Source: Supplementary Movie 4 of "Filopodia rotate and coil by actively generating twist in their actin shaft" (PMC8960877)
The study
The authors use optical tweezers, confocal microscopy and modelling to study how filopodia, and the actin shaft inside them, move in several cell types.

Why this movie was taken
It belongs to the tracer-bead assay. A membrane tether, treated as an artificially extended filopodium, is pulled from a human MCF7-type breast carcinoma cell with a 4.95 µm vitronectin-coated bead, which is then fixed to the glass (not shown here). A 0.99 µm vitronectin-coated tracer bead (red) is placed on the tether and the trap is turned off. Cyan is EGFP Lifeact-7, marking F-actin. Vitronectin binds integrins, so the bead was meant to report movement of the actin inside. One panel: a 3D reconstruction of confocal stacks in a box with unitless axis numbers. Unsure: the caption says MCF7, bead not linked to actin, 0.39 s interval, 114 s total; but it also says same as Movie 3 (uninduced MCF7-p95ErbB2, 8 s, 384 s), which fits the 48 frames better. The caption's 5 µm scale bar is not seen in the supplied frames.

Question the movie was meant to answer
How, if at all, does the bead move relative to the filopodium over time?

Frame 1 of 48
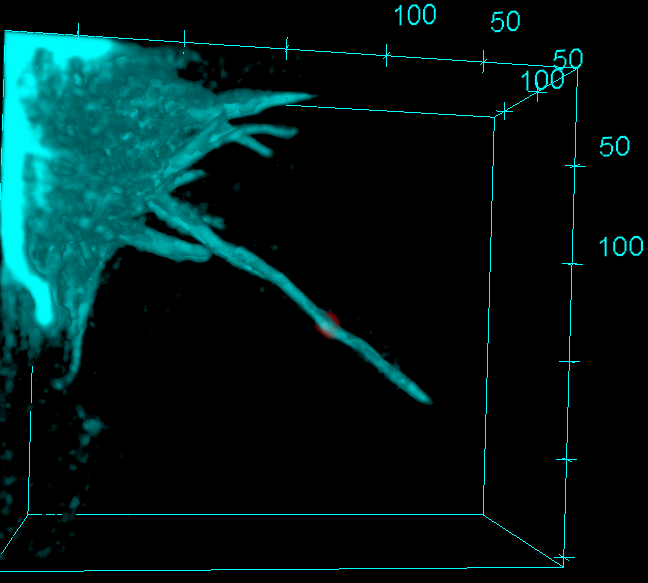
A breast carcinoma cell extends thin, membrane-covered protrusions from its edge, and the longest is the tether pulled out with the large bead, serving as an artificial filopodium. A freshly pulled tether is generally a tube of bare membrane that actin can then grow into. Here Lifeact already labels it from its base at the cell edge to its far visible end. The companion movie of the same recording, which shows the large bead, places that end at the bead's surface, so F-actin probably spans the whole tether, although unbound Lifeact could contribute some signal. Shorter protrusions nearby, some forked, show that this edge also carries actin-rich extensions of its own.

In filopodia generally, actin assembles at the tip while the shaft flows back toward the cell, driven by assembly and by myosin and cortical pulling; in some cells the shaft also twists. The tracer bead tests whether such motion reaches the surface. Vitronectin can engage integrins, which adaptors such as talin can link to actin. A coupled bead could travel cellward or circle the tether; an uncoupled one should mostly jitter or drift with the membrane.

The bead now sits against the tether roughly two-thirds of the way out, with actin on both sides of it. Contact alone does not show coupling, and one frame cannot reveal flow or rotation.

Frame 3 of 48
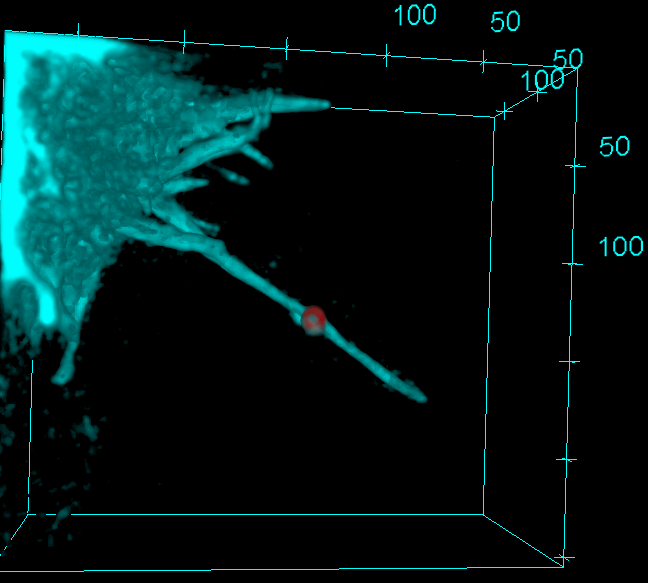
The tracer bead has moved around the tether, not just along it. It starts partly hidden behind the actin shaft, then sits fully exposed at the side, and now lies across the front. That order fits roughly half a turn, as expected if integrins linked it to a twisting actin core, though depth is poorly resolved here. A bead held only by fluid membrane could also wander around the tube, so turning in the same direction must continue to argue for rotation. The bead also shifts cellward by about half its diameter, but the tether's far end retreats slightly too, so retrograde transport is not yet established.

The tether straightens as a short protrusion at its base comes to lie against it, giving a two-legged root, perhaps through lateral contact or merging of actin bundles. Farther along the edge, a forked protrusion's outer branch swings toward its longer neighbour, so these extensions bend and sweep as well.

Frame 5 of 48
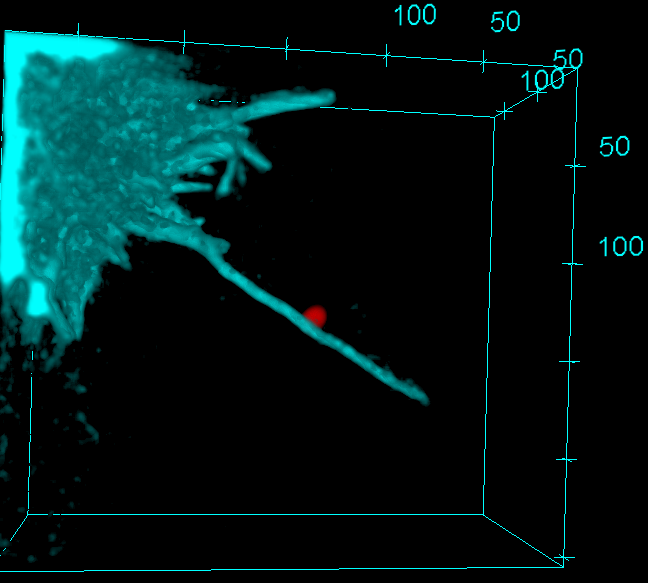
The tracer bead keeps moving around the tether while holding its position along it. From the front it swings to the flank facing the forked protrusion, then slips partly behind the actin shaft. It had reached the front from the opposite flank, so it has kept one sense so far and has nearly completed a turn since it lay partly behind the shaft. That is compatible with an integrin-linked bead carried by a turning core. Neither its distance from the cell nor the tether's far end changes clearly, so this interval gives no support for retrograde transport. Around-the-tube diffusion or a loose membrane attachment remains possible.

The forked protrusion swings away from its longer neighbour and bends sharply toward the tether, probably because its actin shaft buckles or twists under forces from the cortex. Some of its apparent new fingers may be one tip caught at several positions during the stack. On the other side of the tether, a slender protrusion shortens, by retraction or by tilting in depth.

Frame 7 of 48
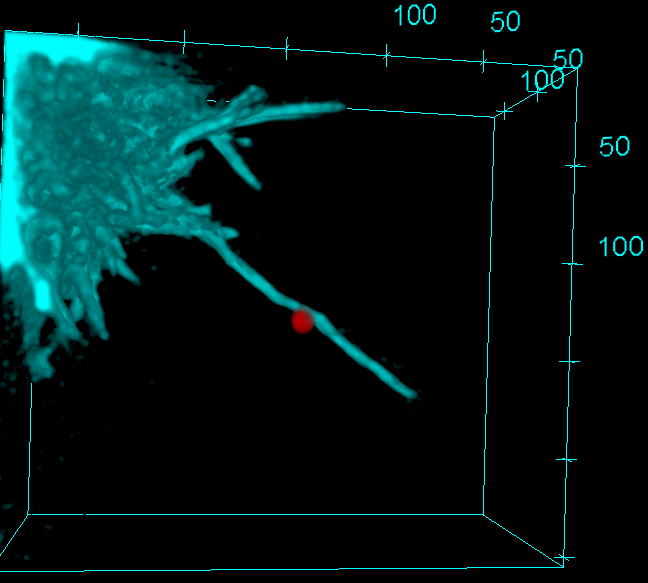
The tracer bead passes behind the actin shaft and comes out fully exposed on the opposite flank. Since lying across the front, it has gone to the flank facing the forked protrusion, then behind, then to the far flank: about three-quarters of a turn with no clear reversal. That strengthens the case for a twisting actin core dragging the bead through integrins, although wandering on fluid membrane is not excluded.

The bead also shifts cellward by roughly a third of its diameter, while the tether's labelled actin end retreats by about half. This parallel shift could reflect retrograde movement of the shaft, but it is small. The shaft now kinks beside the bead, perhaps from torsion or compression, or from the bead loading it sideways.

The forked protrusion resolves into one straight branch angled toward the tether, and a short branch swings up across its longer neighbour. Protrusions on the tether's other side reach farther out, by growing or by tilting into view.

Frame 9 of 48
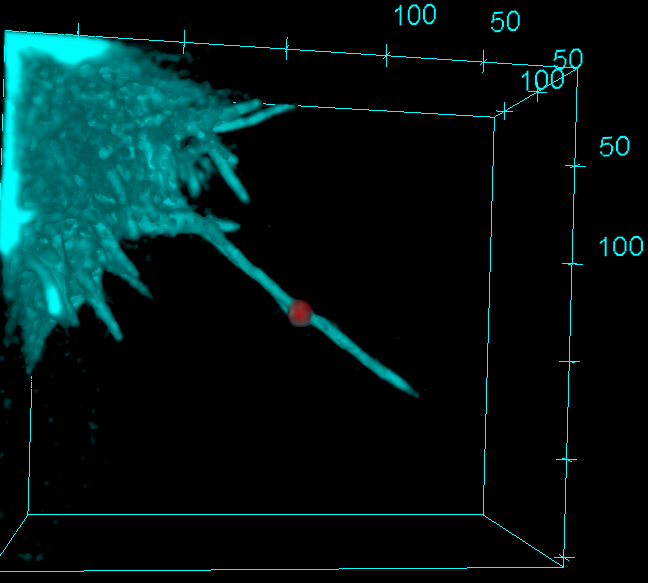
The tracer bead swings from the far flank back onto the tether, most likely across its front, and then nearly stops. If so, it has completed about one same-direction turn since it last lay there, which favours a twisting actin core dragging it through integrins over random wandering. At 8 s per frame, the turn took roughly 40 to 50 s. The Lifeact haze now overlapping the bead leaves front and back uncertain, and could even be actin gathering around it.

The bead edges slightly farther cellward, by about a third of its diameter, while the tether's actin end wavers by much less and keeps its earlier retreat. Bead and end therefore do not shift in step here, so the axial movement is not simply the whole tether sliding inward, but it is still too small to establish retrograde flow. The kink relaxes as the bead comes back over the shaft, so sideways loading by the bead may have caused it.

The long upper protrusion abruptly loses about two bead diameters and its visible root, more probably by swinging out of the imaged volume than by retracting. Protrusions on the tether's other side extend modestly.

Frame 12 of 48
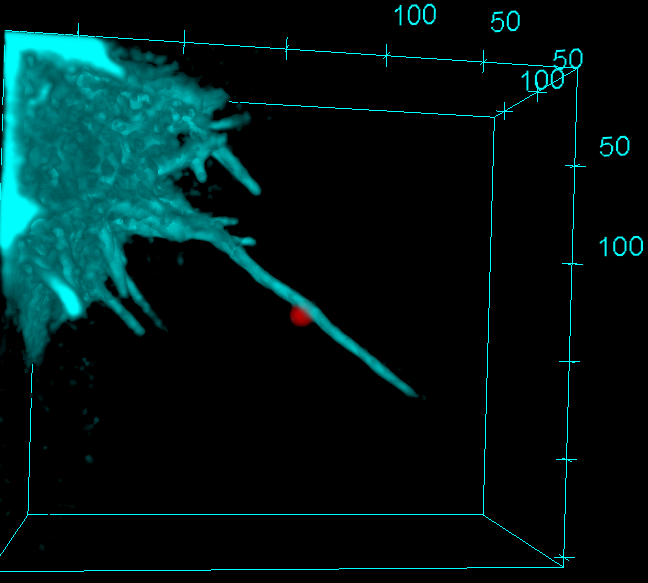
The tracer bead keeps circling the tether in the same sense. It leaves the front, shows fully on the flank facing the forked protrusion and lingers there, then appears on the opposite flank, partly hidden by the shaft, so it most likely passed behind. It reaches the first flank about 48 s after its last visit, at the 8 s interval, which strengthens the case for an actin core twisting an integrin-linked bead. The uneven pace suggests a compliant or slipping link, and the passage behind was not captured.

Neither the bead's distance along the tether nor the labelled actin end changes measurably, so turning currently occurs without clear retrograde transport. The shaft bows slightly away from whichever side the bead occupies, supporting sideways loading by the bead.

The upper protrusions progressively shorten and dim, by retracting or tilting away, while those across the tether sweep toward it and lengthen. The protrusion beside the tether's root now shows two tips.

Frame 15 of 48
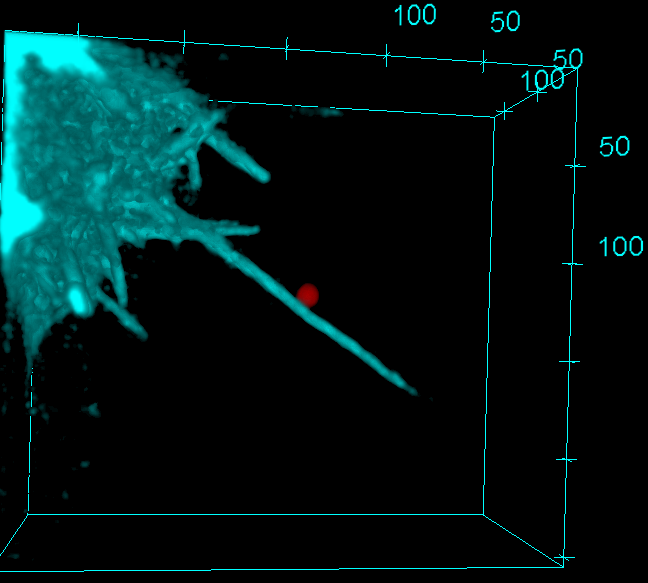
The tracer bead goes round again in the same direction, which further favours a turning actin core dragging it through integrins. It emerges from partly behind the shaft, sits exposed on the far flank, probably crosses the front, and ends fully on the flank facing the forked protrusion. It crosses from flank to flank in about 16 s at the 8 s interval and returns within roughly 30-40 s of its last visit. Unbiased diffusion on fluid membrane would be unlikely to repeat this order so often.

The bead's distance from the cell fluctuates without a lasting shift, and the actin end stays put, so rotation still proceeds without clear retrograde transport. A Lifeact bulge surrounds the bead during the crossing, then vanishes as the shaft straightens; this weakens the idea of lasting actin recruitment and could be blur from movement during the stack.

The forked protrusion's long branch swings steadily away from the tether. Beside the tether's root, the two-tipped protrusion becomes one, probably as its tips align or merge, while a slender one across the tether disappears by retraction or tilting.

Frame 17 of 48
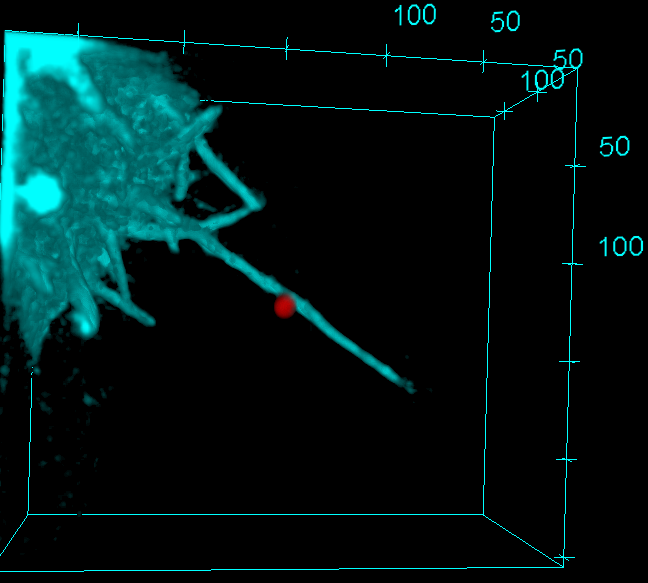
The tracer bead makes another half turn around the tether in the same direction. It leaves the flank facing the forked protrusion, passes behind the actin shaft, which partly covers it, and emerges fully on the opposite flank. This passage was only inferred in the previous circuit, so catching it here makes a reversal across the front less likely and strengthens the case for a turning actin core linked to the bead. Half a turn in about 16 s at 8 s per frame fits the earlier pace. The bead also shifts cellward by about half its diameter while the actin end barely moves, but such shifts have reversed before. The shaft again bends away from the bead.

The forked protrusion's long branch reverses its outward swing and moves toward the tether, while the protrusion at the tether's root swings up to meet it. Their tips coincide within about 8 s, perhaps sticking together through adhesion, though they may only overlap in depth.

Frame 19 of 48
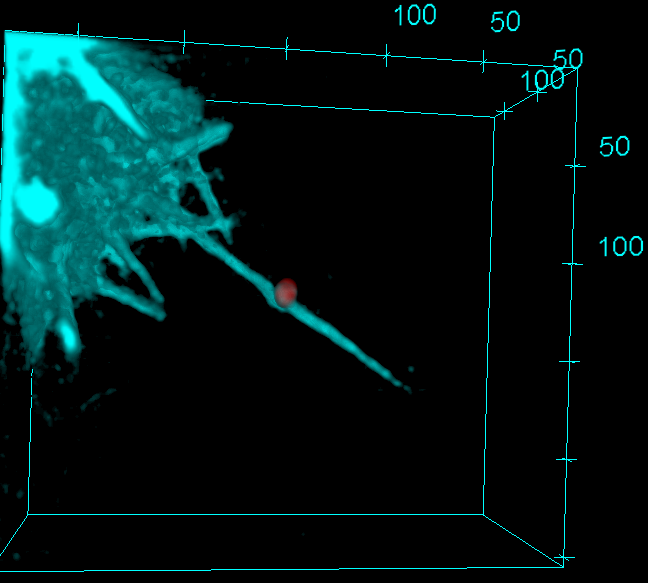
The tracer bead pauses, then turns another step around the tether. It stays exposed on the far flank for about 8 s (at 8 s per frame), then moves onto the shaft under a Lifeact haze, probably crossing the front toward the flank facing the forked protrusion. This continues the same sense of rotation, and the pause again fits a compliant or slipping link to a turning actin core. The bead shifts cellward by about a third of its diameter while the actin end hardly moves, so transport remains unproven. The shaft bows away from the bead on its new side, again suggesting sideways loading.

The forked protrusion's long branch slides past the one at the tether's root, its tip projecting beyond the crossing, so the tips are not simply fixed end to end. Both then shorten and their crossing moves cellward, through joint retraction while adhering or by tilting in depth. Across the tether, the inner slender protrusion sweeps outward until its tip lies beside its neighbour's.

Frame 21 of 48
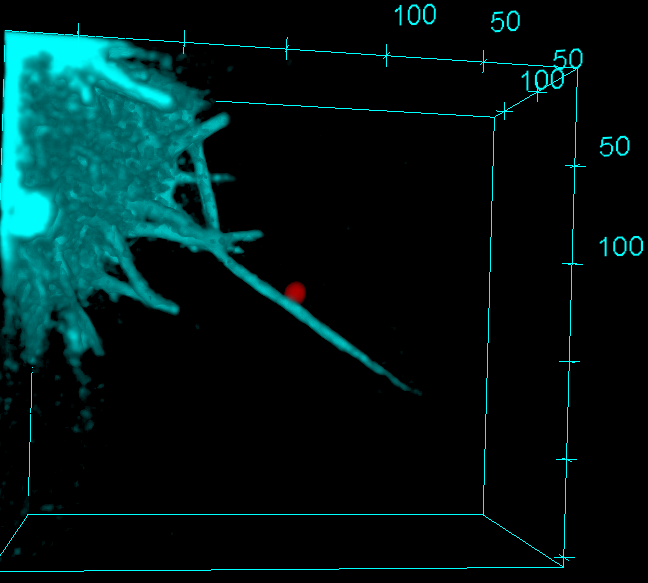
The tracer bead completes the step begun under the Lifeact haze: it emerges fully exposed on the flank facing the forked protrusion, so it most likely crossed the front, in the same sense as before. It then settles slightly toward the shaft, perhaps starting to pass behind. It last left this flank about 40 s ago at 8 s per frame, so the pace of a twisting, integrin-linked actin core holds. The bead shifts outward by about a third of its diameter, which cancels its last cellward shift.

The outer part of the actin shaft is now thinning: near the large bead its Lifeact signal has fallen to less than half of the early level, while the shaft beside the tracer bead stays as bright. That is unlike bleaching, and could mean that fewer filaments are being added at the tip as older shaft moves inward. The shaft around the tracer bead straightens, so its bends are elastic and short-lived.

The forked protrusion's branch swings in until its tip meets the tether's root, while the protrusion beside that root projects farther past the crossing. That argues against their joint retraction. Across the tether, two slender protrusions close into one shared tip, perhaps zippering by adhesion or only overlapping in depth. A strongly labelled protrusion over the cell body also sweeps sideways, so pivoting is not unique to the tether.

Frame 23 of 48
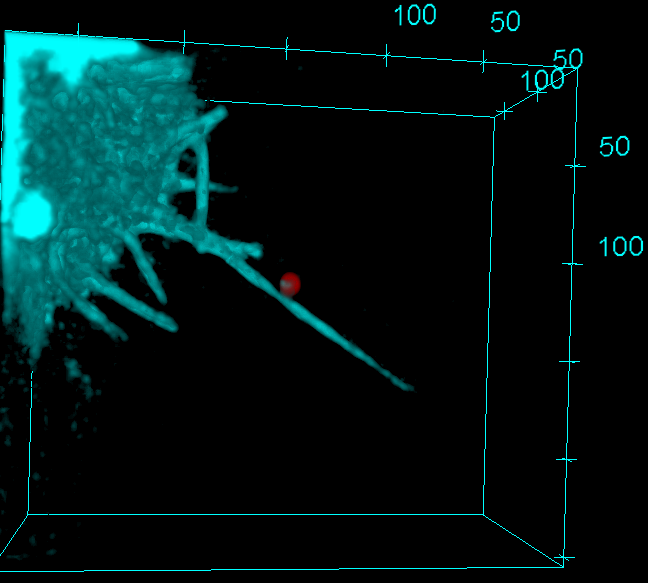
The tracer bead crosses to the far flank and returns to the flank facing the forked protrusion within about 16 s. If it kept its earlier sense, slipping behind the actin shaft and coming back across the front, that is a full turn at roughly double the usual pace. The Lifeact haze on the returning bead fits a front crossing, but a back-and-forth swing could also produce this order, so this is weaker evidence for a twisting core. A fast turn after slow ones could reflect a compliant integrin link catching up.

The bead shifts cellward by roughly 0.4 bead diameters. The outer shaft keeps thinning, to about a third of its early Lifeact signal, and the thinned stretch now reaches farther toward the cell, as it would if older, thicker shaft were flowing inward and only thinly replaced at the tip. Loss of filaments in place could look similar. Over the notes so far the bead's cellward shifts exceed its outward ones, so slow net transport with the shaft is more plausible than each step suggested.

The forked protrusion's branch stays joined to the tether's root as their junction moves cellward, suggesting adhesion. The slender pair across the tether separates again, so it had not zippered stably.

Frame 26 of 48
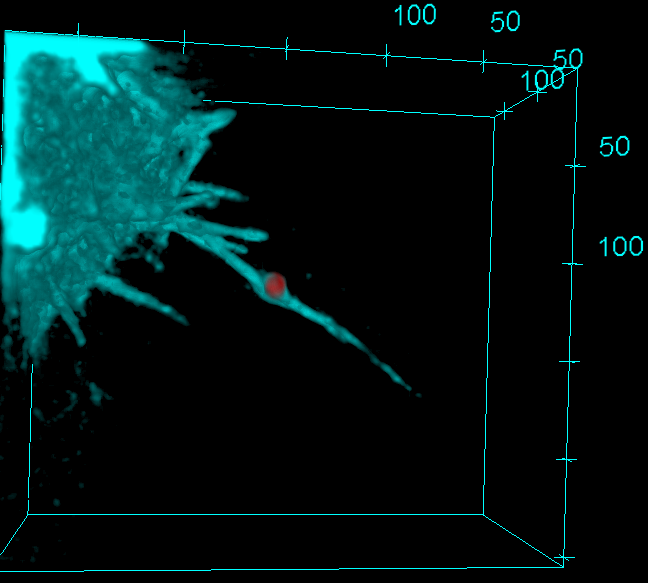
The tracer bead makes about three-quarters of a turn around the tether in the established sense. It passes behind the actin shaft, emerges fully on the far flank, then moves back over the shaft under Lifeact haze, probably across the front. At 8 s per frame this takes about 24 s, faster than the early turns. That makes the previous rapid circuit more believable and favours a twisting core dragging the bead through integrins.

The bead also ends about half its diameter nearer the cell. Meanwhile the outer shaft breaks into faint pieces, its Lifeact falling to roughly a sixth of the early level with an open gap between the thick inner shaft and the remnants near the large bead. The thick shaft has thus withdrawn toward the cell along with the bead. Retrograde flow outrunning assembly at the tip would do this, though severing or disassembly could also open a gap. The faint far end persists, so the membrane tether itself has not let go. The shaft again bends around the bead.

The forked protrusion's branch slides cellward along the tether's root, then separates from it, so any adhesion was reversible. The root's neighbour splits into two tips again. Across the tether, the inner slender protrusion disappears within about 8 s, by retracting or tilting away.

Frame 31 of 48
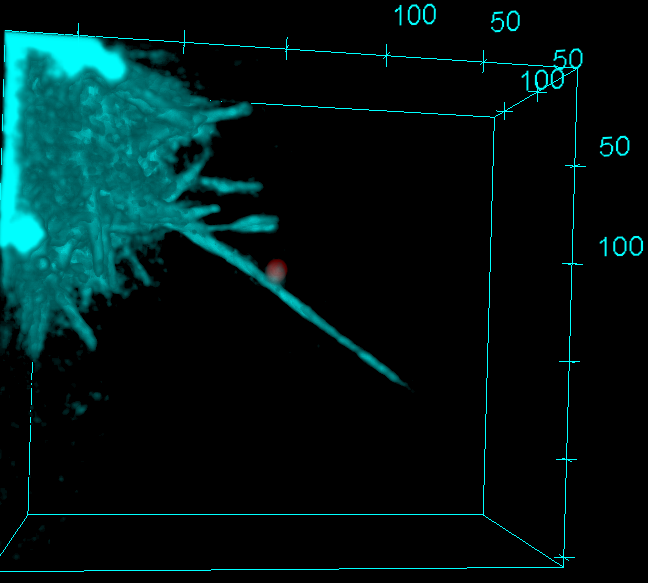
The tracer bead completes another turn around the tether in the established sense, plus about a quarter turn. It moves off the front to the flank facing the forked protrusion, passes behind the actin shaft, which partly covers it, emerges on the far flank, and returns across the front to the first flank. This well-ordered circuit takes about 32 s at 8 s per frame, which strengthens the case for a twisting actin core dragging the bead through integrins. The shaft straightens, so its latest bend was also elastic.

Lifeact fills the gap in the outer shaft within two to three frames, to about 60% of the early level, so F-actin has grown back, probably from the tip. The remaining thin spot gives a mark on the actin itself: it drifts cellward by about half a bead diameter, while the bead moves by about a third. Actin and bead moving the same way at similar speeds, near 10 nm/s, is direct if modest evidence that the shaft flows inward and carries the bead.

The two-tipped protrusion at the root leans toward the tether, then swings away within about 8 s as a single club. A slender protrusion above it fades and reappears, favouring tilting over retraction there, while the one across the tether shortens and is lost.

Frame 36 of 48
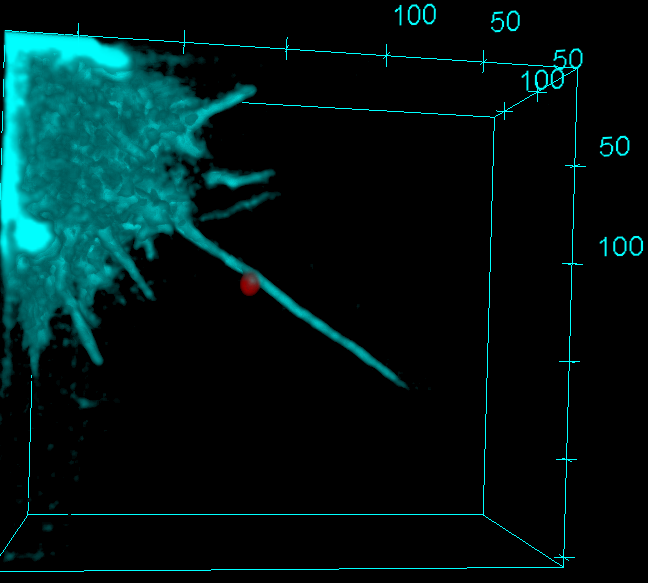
The tracer bead continues around the tether in the established sense, but unevenly. It sits exposed on the flank facing the forked protrusion for about 16 s at 8 s per frame, slips behind the actin shaft, emerges on the far flank within another 16 s, and then edges back over the shaft under Lifeact haze. The pause fits a twisting actin core pulling through a compliant or slipping integrin link. The root's neighbour swings its tip close to the bead during the pause, so brief contact is another possibility, though depth is unresolved.

The bead moves cellward by roughly 0.7 bead diameters, mostly while passing behind and onto the far flank, whereas the actin end shows no net shift. This larger step favours retrograde transport of the bead along with its turning, possibly balanced by assembly at the tip.

The neighbour then swings away and dims, probably by tilting. Across the tether, a protrusion lying over the cell body sweeps clear of the edge, so pivoting remains widespread.

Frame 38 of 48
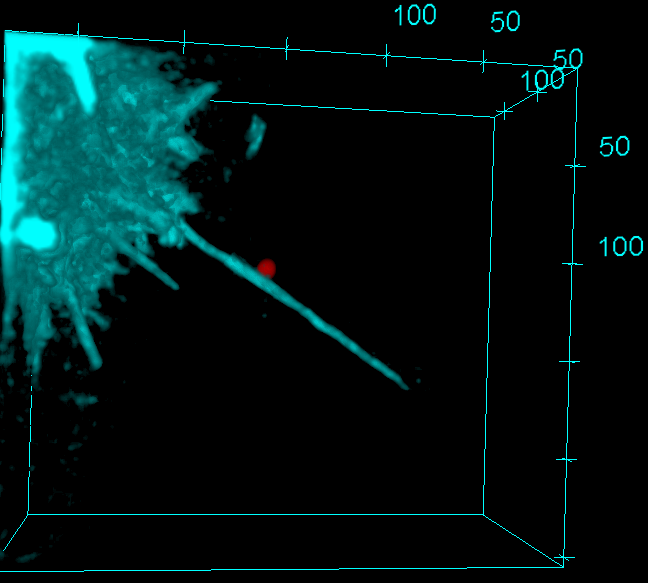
The actin shaft keeps turning the tracer bead in the established sense, giving about another half turn. The bead leaves the far flank, crosses the shaft under Lifeact haze, most likely in front, and sits fully exposed on the flank facing the forked protrusion within about 16 s at 8 s per frame. This repeated order still favours a twisting core linked through integrins, though depth during the crossing is inferred. The haze vanishes once the bead is clear, again arguing against lasting actin recruitment.

The bead and actin end both shift cellward, then back, leaving the bead slightly farther out. Transport therefore pauses here, and part of the previous cellward step may be similar fluctuation, although the bead remains well inward of its start.

One protrusion beside the forked one arches and swings up away from the tether, while its fainter companion disappears, probably by tilting. The strongly labelled protrusion over the cell body pivots sharply, and the slender one across the tether sweeps toward it, so turning forces probably act at many protrusion bases.

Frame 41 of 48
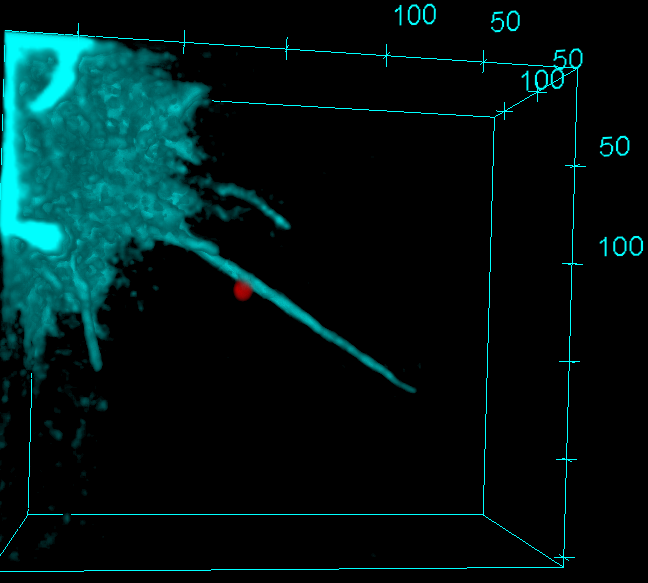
The actin shaft carries the tracer bead through another half turn in the established sense. The bead slips from the flank facing the forked protrusion to behind the shaft, emerges partly covered on the far flank, then sits fully exposed there. At 8 s per frame this takes about 24 s, again favouring a twisting core linked through integrins, and the shaft's partial cover on both sides supports a passage behind.

The bead ends about a third of its diameter nearer the cell while the actin end extends by slightly more. Those opposite shifts mean the whole tether did not simply slide inward. They fit retrograde flow of the shaft with tip assembly, although both lie within earlier fluctuations.

The protrusion beside the tether's root swings up, lies along the tether and seems to cross in front of it, pivoting at its base and perhaps sticking briefly. On the other side an arched protrusion reappears, probably by tilting back into view, and the strongly labelled one over the cell body curls sideways, so its actin core bends as it pivots.

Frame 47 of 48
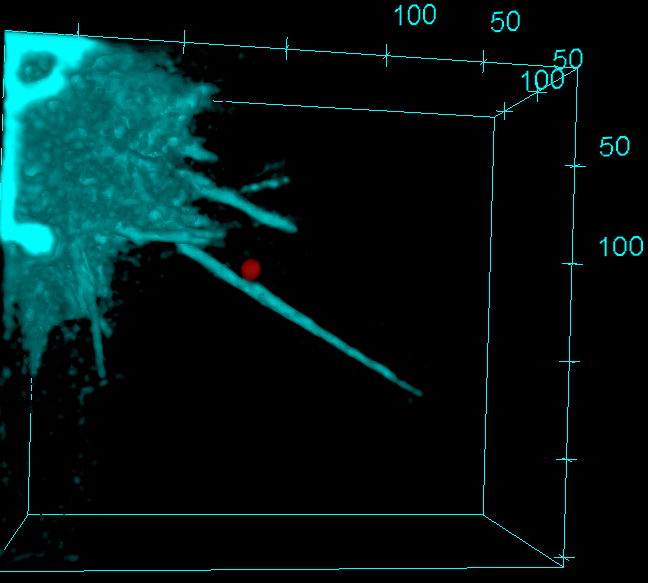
The actin shaft carries the tracer bead through another half turn in the established sense, but haltingly. The bead leaves the far flank, stays over the shaft under Lifeact haze for about 16 s at 8 s per frame, most likely in front, then appears fully exposed on the flank facing the forked protrusion within 8 s and stays there. A pause then a jump is what a compliant or slipping integrin link to a turning core could give.

The bead moves cellward by only about a quarter of its diameter here. Over the movie, however, it has gone from roughly two-thirds of the way out to about a quarter, while the actin end persists at the large bead. Together with the thin spot that drifted cellward in the shaft, this supports transport with rotation, probably retrograde flow balanced by tip assembly. The outer shaft remains thinner than at the start, so that replacement is incomplete. This fits an actin-linked bead better than the caption's unlinked one.

The root's neighbour peels away from the tether, so any sticking was reversible, and a side branch of the forked group sweeps outward.

